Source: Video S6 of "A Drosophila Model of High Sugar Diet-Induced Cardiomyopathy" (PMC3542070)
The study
The authors feed adult flies defined diets after eclosion, film their exposed hearts at high speed, and measure rhythm, heart period and heart diameters. They also test the role of the hexosamine biosynthetic pathway, one of the routes that glucose can enter.

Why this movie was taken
Glucosamine enters the hexosamine pathway downstream of the enzyme GFAT, so feeding it is a way to raise flux through that pathway. The fly is wild type (probably Canton S, the strain named for the matching measurements), kept for three weeks after eclosion on low-sucrose food (0.15 M sucrose) with 0.1 M glucosamine added. This is a single-panel greyscale optical recording of the heart, with no fluorescent marker described. The methods give 100 to 140 frames per second for such recordings; the exact rate here is not stated, and many frames in the file are duplicates. No clock or scale bar is visible.

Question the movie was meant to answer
How does the heart beat in a fly fed glucosamine, in terms of the regularity of the rhythm and the movement of the heart walls?

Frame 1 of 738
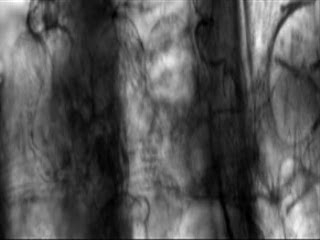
The system is the adult fly's heart, a tube of contractile cardiomyocytes along the dorsal midline of the abdomen. The beat is myogenic: calcium entering with each action potential, plus calcium released from internal stores, shortens myofibrils that run largely around the tube and squeezes hemolymph along it. Potassium currents and calcium reuptake then let the wall relax, and the heart refills through valved ostia. Alary muscles tie it to the lateral body wall, a layer of longitudinal muscle underlies it (PMC10822924), and nephrocytes called pericardial cells flank it.

Glucosamine enters the hexosamine pathway below GFAT, so it should raise UDP-GlcNAc, the donor for O-GlcNAc modification of proteins, without extra dietary sucrose. Altered calcium handling or repolarisation could disturb rhythm, while altered contractile proteins or matrix could limit wall movement.

In this unlabelled view, the two broad dark bands are probably the pigmented stripes of neighbouring tergites, which cross the abdomen from side to side. The heart should then run at right angles to them, passing over dark and pale zones alike, though its walls are hard to trace. Rounded outlines beside it may be pericardial cells, the dark branching lines are probably tracheae, and the fibres converging at one point could be an alary muscle attachment. The tissue looks intact, but one frame cannot distinguish diastole from systole or a pause, so rhythm and wall excursion remain open.

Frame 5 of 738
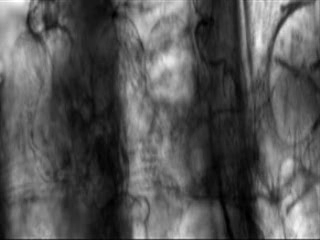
The heart does not visibly contract or relax over this interval. The probable tracheae, the lateral fibres and the tissue on both sides of the heart's probable path all hold their positions, and the faint tonal differences within one dark band are too small to count as wall movement.

The myocardium could be in the quiet part of diastole, with calcium returned to internal stores and the myofibrils relaxed, or it could be holding a sustained contraction. Without a second wall position to compare, the frames cannot separate these.

In other adult flies a contraction typically lasts a few tenths of a second, so a stretch this short, which may include duplicated frames, could easily fall between movements. It is therefore not evidence of a prolonged pause, nor of any glucosamine effect on rhythm. My placement of the heart across the dark bands also stays provisional until its walls are seen to move.

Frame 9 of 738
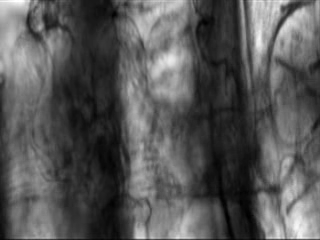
The heart makes its first contraction, seen as tissue on two sides of it closing inward together. The fibres beside the heart stay still at first, then shift abruptly between neighbouring frames. Their convergence point slides toward the heart's centre line, across the body axis, and the spread fan narrows into a band, while on the opposite side a strand of crossing fibres moves inward to meet it. The gap between the two narrows by nearly a tenth, and the rounded outlines between and beyond them largely hold their places. Movement in opposite directions argues against stage drift and against a one-sided body-wall twitch.

This is what circular cardiomyocyte shortening should do: as the tube narrows, it draws its attachments in from both flanks. The fibres are probably alary muscle or connective strands, pulled by the heart rather than shortening on their own, although the frames cannot show which tissue generates the force.

The walls themselves are still not outlined, so the closing gap is a stand-in for heart diameter. The far end of the heart in view has barely begun to move, so the contraction may not start everywhere at once. One movement cannot show whether the rhythm is regular.

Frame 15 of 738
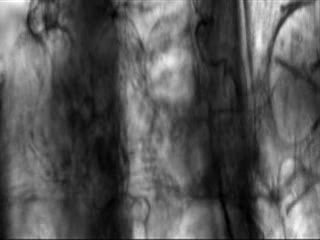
The contraction passes along the heart and gives way to relaxation. While the lateral fibres open back into a fan, tissue at the far end of the heart, beyond the other dark band, is only now drawn inward, and it recoils in its turn a couple of frames later. The fold that appears and fades there is therefore the same beat arriving later. A delay that grows along the tube is expected if the action potential spreads from cardiomyocyte to cardiomyocyte, and it makes a local twitch of the fibres or a whole-body movement less likely.

The crossing strand opposite the fan also moves back out as the fan reopens, so both sides of the heart separate again. The short displaced state is probably systole and the longer-held fan position diastole. Cardiomyocytes would then be pumping calcium back into the sarcoplasmic reticulum through SERCA, letting myofibrils relax while stretched matrix and alary muscles recoil.

Most of the return at the fan is over within four frames. The film does not show which end of the heart is toward the head, so the direction of hemolymph flow stays open, and the rhythm is still unresolved.

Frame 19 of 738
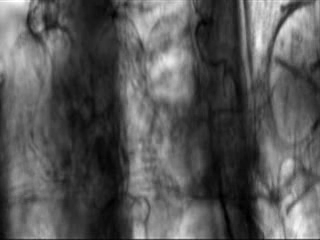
The heart stays at rest after its first contraction. The lateral fibres keep their open fan and their convergence point does not move, the crossing strand opposite them is still, and the fine folds at the far end of the heart hold their shape with only faint tonal differences.

The fibres have settled into much the same position they held before the pull, without overshoot or a second twitch. This modestly supports the fan as the relaxed state and the brief displacement as the active one. If the heart drives the movement, the cardiomyocytes are probably in diastole, with cytosolic calcium low and the membrane not yet back at threshold for the next action potential.

Refilling through the ostia cannot be seen here. The stretch is also too short, and may include duplicated frames, to count as a prolonged pause. The timing of the next pull will give the first measure of beat interval.

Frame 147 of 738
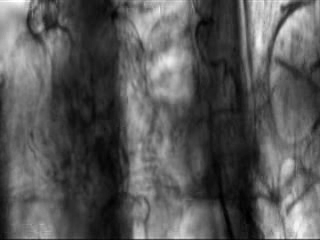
The heart has settled into a repeating beat, contracting seven more times since the last note at intervals of about 18 to 20 frames. In the latest cycle the lateral fibres hold their open fan, gather abruptly into a band, then spread most of the way back within a few frames. The crossing strand opposite them moves inward and out again with them, so both sides of the heart close together. The active state fills only about a fifth of the cycle, as expected if a brief systole is followed by a longer diastole. Duplicated frames prevent a reliable conversion to seconds.

Every one of these beats begins at the fan end and reaches the far end of the heart one to two frames later, about a tenth of a cycle or less. One dominant pacemaker site lying beyond the fan end, with the action potential spreading between coupled cardiomyocytes, would explain this order. The movie does not show which end is anterior.

The attachments return to nearly the same resting position as many beats earlier, so no lasting contracture is visible, and the cardiomyocytes are probably clearing calcium well enough between beats. There is no double twitch. The walls themselves are not outlined, so heart diameter and any glucosamine effect remain unresolved.

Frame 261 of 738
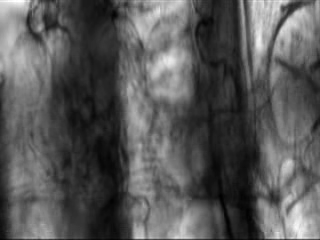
The heart keeps the same beat, with six more contractions at intervals of about 17 to 20 frames and full recovery after each. In the latest cycle the lateral fibres stay fanned, then gather within a couple of frames as their convergence point slides toward the heart's centre line, and the strand on the opposite side moves in to meet them. They are mostly reopened two frames after the peak, while the far end of the heart is still contracted, and everything has settled four frames after that.

The order is again fan end first and far end one to two frames later, so the site that starts the beat has not moved. The resting fan closely matches that of the earlier beats, so resting tension shows no visible drift. This fits cardiomyocytes that clear calcium and relax between beats, though calcium itself is not seen.

The large rounded outline shifts very slightly at the peak, so a little of the force spreads into neighbouring tissue.

The intervals so far vary by only a few frames, which indicates a steady rhythm over these beats. The closing of the two sides can be followed, but without outlined walls it is not a true fractional shortening.

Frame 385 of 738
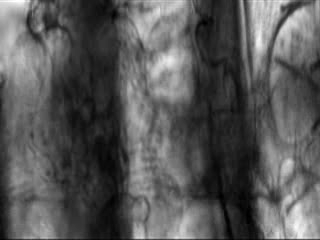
One beat since the last note ran the other way along the heart. Near frame 307 the far end contracts first and the fan end follows about two frames later, the reverse of every earlier beat. The far end fires early, about 14 to 15 frames after its previous contraction instead of the usual 18 to 20, and the two sides at the fan end close only about half as far as usual. A second site near the far end probably reached threshold before the usual one, so excitation spread backward. The fan end may have been pulled less because it was activated late, or because the force was distributed differently. Intact adult flies normally alternate between forward- and backward-running beats (PMC5362267), so a single reversal need not be a fault.

The usual direction returns with the very next beat, which follows after a short interval of about 16 frames. In the latest cycle the lateral fibres stay fanned for the first half, are pulled into a narrow band, and are nearly open again two frames later. The fold at the far end appears with the pull but outlasts it by a frame or two, as a travelling contraction predicts.

The resting fan matches earlier beats, so the cardiomyocytes probably still clear calcium and release their cross-bridges between contractions.

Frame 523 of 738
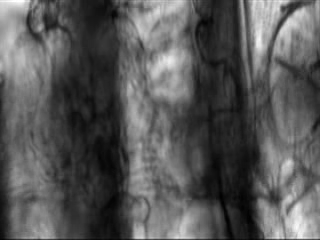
The heart reverses direction twice more in this stretch, and its beats crowd together around those reversals. Near frame 414 and again near frame 461 the far end contracts before the fan end, the first by under one frame and the second by about two. In the second, the far end fires only about 12 frames after its previous contraction, and at the fan end both reversed beats close the two sides only about half as far as usual. The beats that follow come about 15 to 16 frames later at the fan end, after which intervals return to 18 to 20 frames.

The temporary quickening therefore looks like early beats from a second site, with the usual pacemaker reset by each one, more than a smooth change of its own rate. The nearly simultaneous activation near frame 414 fits two waves that started at opposite ends and met, though this is a guess. Heart nerves or a local change in excitability could favour the second site; neither is visible.

By the latest cycle the ordinary order is back: the lateral fibres rest as an open fan, are drawn toward the heart's centre line as the opposite strand moves in, and mostly reopen within two frames, while the far end follows. The resting position is nearly unchanged.

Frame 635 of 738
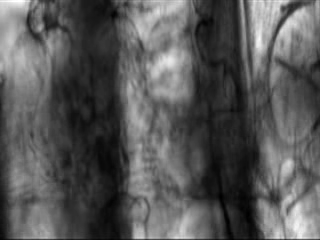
The heart beats six more times in this stretch, and a slower movement of neighbouring tissue interrupts the view once. From about frame 567 the tissue between the dark bands shifts gradually over several frames and a dark crease forms at the edge of the heart's path, before the beat arrives near frame 575. The heartbeat moves the tissue within about two frames, so this slower shift is probably a body-wall or gut contraction rather than a cardiac one. The beat that falls during it still comes on time and is only modestly smaller at the fan end, and part of the tissue stays slightly displaced afterward.

All other beats run in the usual order, from the fan end to the far end in about two frames, at intervals of roughly 17 to 20 frames. In the latest cycle the lateral fibres rest as an open fan, are drawn toward the heart's centre line as the opposite strand moves inward, and are reopened four frames after the pull appears.

The cardiomyocytes are therefore probably still supplying enough ATP for both cross-bridge cycling and calcium reuptake. This short-term stability does not clear the hexosamine pathway, however: protein changes built up over three weeks of glucosamine feeding could alter beat interval or strength, and detecting that needs an untreated fly.

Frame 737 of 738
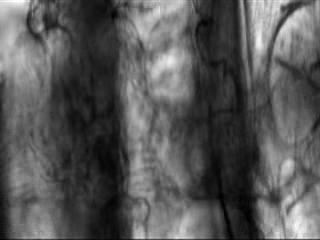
The heart reverses direction once more and then ends the recording in its usual pattern. Near frame 661 the far end contracts about two frames before the fan end and about three frames earlier than its own rhythm predicts, and the two sides at the fan end again close only about half as far as usual. The next beat is nearly simultaneous along the heart and also smaller at the fan end. Over the following beats the usual order returns and the closing recovers to near its ordinary size, so the regular pacemaker probably regains control gradually.

In the last cycle the lateral fibres gather between neighbouring frames as the opposite strand moves inward, and the fold at the far end follows about two frames later. By the final frame the fan, the small loop and the transverse edge beside it are all back at, or very close to, the positions they held before the pull. Relaxation is thus essentially complete along the part of the heart in view; the loop and the far end merely recovered slightly later because they were activated later.

The beats show coordinated contraction with occasional changes of starting point. Attributing these to hexosamine flux needs matched flies without glucosamine.

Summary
The adult fly heart is a myogenic tube. Calcium rises with each action potential and shortens the cardiomyocytes. Repolarisation and calcium reuptake then let the tube relax and refill. In this unlabelled movie the heart probably runs across the two dark tergite bands. Its beat is read from tissue on both sides: a fan of fibres, probably alary muscle or connective strands, and a crossing strand opposite. Both move inward together and recoil.

The heart contracts 41 times, from frame 9 to frame 731, at intervals of about 15 to 20 frames, most of them 18 to 20. Each contraction lasts only a few frames, so the relaxed phase fills about four fifths of the cycle. No beat is missed or sustained. Most beats start at the fan end and reach the far end one to two frames later. Four (near frames 307, 414, 461 and 661) run the other way and are weaker at the fan end. Resting position hardly drifts, apart from a small shift after a slower, probably non-cardiac movement around frames 567–575. Duplicated frames prevent conversion to seconds. Calcium and hemolymph flow were not visible.

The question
The movie answers this partly. The rhythm is fairly regular: the spread of intervals is about 7% of the typical interval, with no long pause or fibrillation-like run. It is not uniform, because four beats start early from the opposite end and bring short intervals with them.

The heart's two sides do move: at the fan end the gap between tracked tissues narrows by nearly a tenth in an ordinary beat and by about half that in reversed beats. The walls themselves are not outlined, so this is not a true fractional shortening. In the low-sucrose wild-type recording from the same study (Video S1), interval spread is similar, about 6%, and none of 67 beats is clearly reversed, but the delay along that heart is too short for a strong test. One fly per condition cannot show what glucosamine did.

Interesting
1. Four beats reverse direction, and the crowding around frames 415–480 comes with two of them. A second pacemaker site probably fires early and resets the usual one. Intact flies normally alternate between beat directions (PMC5362267), so this could be ordinary pacemaker switching or altered excitability. Confidence is high for the reversed order, low for the cause. Calcium imaging along the tube, with and without cardiac nerves and glucosamine, would test it.

2. Reversed beats close the fan end only about half as far, while the far end moves normally. Late activation, a shorter filling time or a different distribution of force could each explain this. Confidence is moderate, because brief peaks are sampled coarsely. Labelled walls filmed at the original rate would separate these.

3. A slow tissue shift around frames 567–575 leaves the beat on time and only modestly smaller. Body-wall or gut muscle probably moved the heart's surroundings without exciting it. Confidence is moderate. Labelling body-wall muscle, gut and heart together would test it.

